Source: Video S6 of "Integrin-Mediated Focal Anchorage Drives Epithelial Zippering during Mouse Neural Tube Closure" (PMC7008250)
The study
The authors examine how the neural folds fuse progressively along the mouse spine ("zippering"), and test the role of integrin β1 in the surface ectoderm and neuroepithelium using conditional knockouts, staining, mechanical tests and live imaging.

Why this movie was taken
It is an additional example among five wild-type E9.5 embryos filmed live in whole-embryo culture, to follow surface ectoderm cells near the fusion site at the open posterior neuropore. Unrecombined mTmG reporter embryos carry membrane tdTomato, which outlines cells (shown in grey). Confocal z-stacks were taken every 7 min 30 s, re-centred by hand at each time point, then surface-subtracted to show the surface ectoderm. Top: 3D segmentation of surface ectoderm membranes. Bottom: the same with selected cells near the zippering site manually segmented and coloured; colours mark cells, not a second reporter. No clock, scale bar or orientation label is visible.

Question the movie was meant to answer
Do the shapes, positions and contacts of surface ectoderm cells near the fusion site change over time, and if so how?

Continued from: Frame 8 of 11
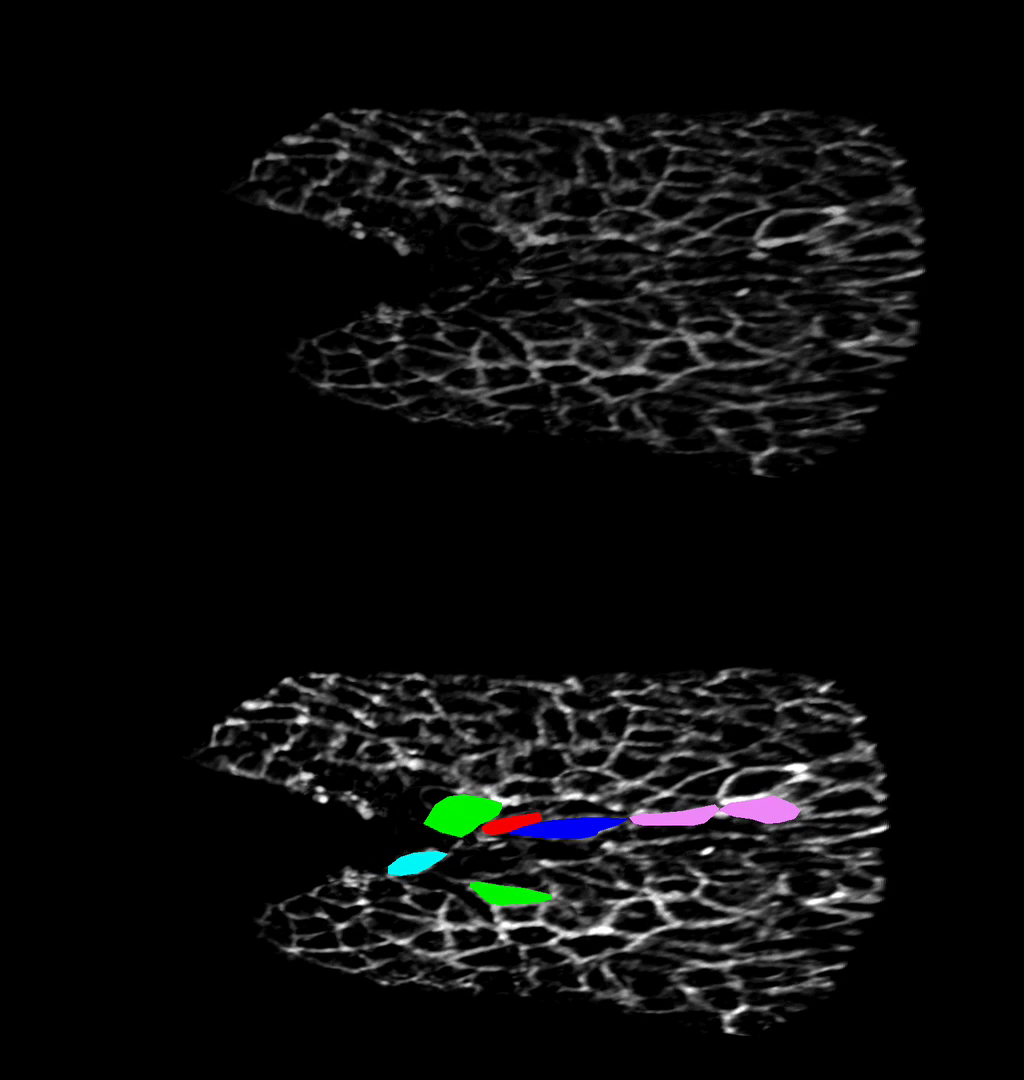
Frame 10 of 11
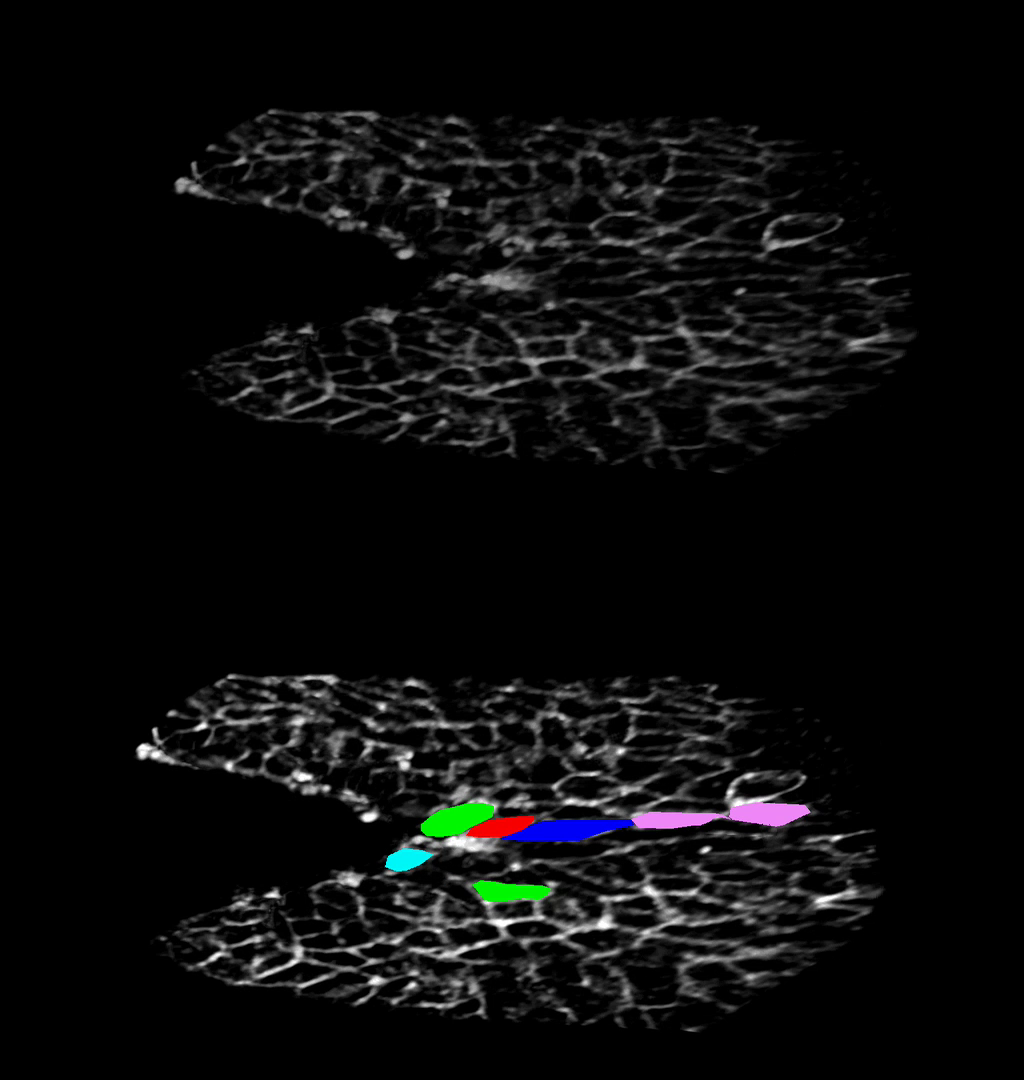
The surface ectoderm at the zippering point is bringing a cell from one fold into line with the midline. The small fork cell has regained length and reaches farther caudally along the adjoining fold's cell, so their shared border is about half as long again. That cell has narrowed across the midline by about a quarter and slants along the body axis, as if being drawn into the midline row. The elongated neighbour has also lengthened. Surrounding tissue on both folds and the opposite fold's lateral cell hardly changed in length, so uniform tilt is an unlikely cause. This resembles a partial rearrangement at the fork, with one border growing while no neighbours are lost.

Dense membrane has reappeared beside the fork cell, with strands reaching toward the opposite rim cell. Its near-absence in frame 8 was therefore temporary or an extraction artefact. Renewed ruffling or crowded cell borders could explain it.

The rim cell has shortened, drawing back its rostral tip, but lies no farther from the adjoining fold's cell. It remains separate; no zippering step past these cells is evident. The daughters stay end to end.

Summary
The surface ectoderm covers both neural folds as one sheet and closes over the mouse spine by making new contacts at the zippering point. Times assume one frame per 7.5-minute stack. At 0 min, axially stretched cells lay along the new midline, and several borders converged at the fork. By 15 min the rostral marked cell had divided along the body axis, and its daughters stayed end to end, lengthening as they probably respread.

From about 15 to 38 min the folds converged: the strip between marked cells of the two folds lost about half its width, then held steady to 75 min. Unmarked tissue lengthened along the body axis for part of this time, so tilt may contribute. The fork cell and its elongated neighbour repeatedly lengthened and shortened, sometimes in opposite directions, as fluctuating tension could produce. From about 52 min the adjoining fold's marked cell narrowed and slanted toward the body axis while its border with the fork cell grew. The opposite rim cell came nearer but never joined, so I saw no completed zippering step. Integrins and matrix are not labelled, so their role here comes from other work.

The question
Partly answered. Shapes change clearly and often reversibly: the elongated midline cell is longest and thin in frame 5, shortest after that in frame 7 and long again in frames 10–11. Contacts are mostly stable: the fork cell, its neighbours and the chain behind them stay connected in all 11 frames. Borders nevertheless change length. The fork cell meets the adjoining fold's cell nearly at a point in frames 3–4, but along a border in frames 9–11 about twice as long as at the start. Positions also shift: the rim cell's distance from the adjoining fold's cell falls by about two-thirds. Persistent convergence on the fork suggests a partial rosette. Tilt, manual segmentation and hand re-centring limit measurements, and this is one embryo with few marked cells.

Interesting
1. A midline cell divides along the body axis (frames 2–3). Such divisions could add midline cells without widening it. The division is well supported by the membranes themselves; its role is a guess from one event. Mapping division angles against cell shape, and blocking mitosis briefly, would test this.

2. The fork cell and its elongated neighbour change length together in frames 1–5, partly with the whole sheet, but oppositely in frames 6–8 and 10–11, when surrounding tissue is steady. Fluctuating contractility could pass load between cells that stay attached, but laser cuts elsewhere show that a long cell is not necessarily under more tension (PMC10618430). Confidence is moderate to low because thin tips are easily mis-segmented. Faster imaging with a myosin reporter, automated segmentation and laser ablation of borders would help.

3. Dense membrane beside the fork condenses, spreads, largely disappears in frame 8 while nearby tissue stays bright, and is returning by frame 9. A loop appears at a rim in frame 6 and is gone in frame 7. Spinal surface ectoderm is known to make ruffles that need Rac1 (PMC5438870), so these could be ruffles probing the gap, or crowded borders or dying cells. Confidence is low, since surface extraction may contribute. Unsubtracted stacks with mosaic membrane labelling, actin and caspase reporters could distinguish them.

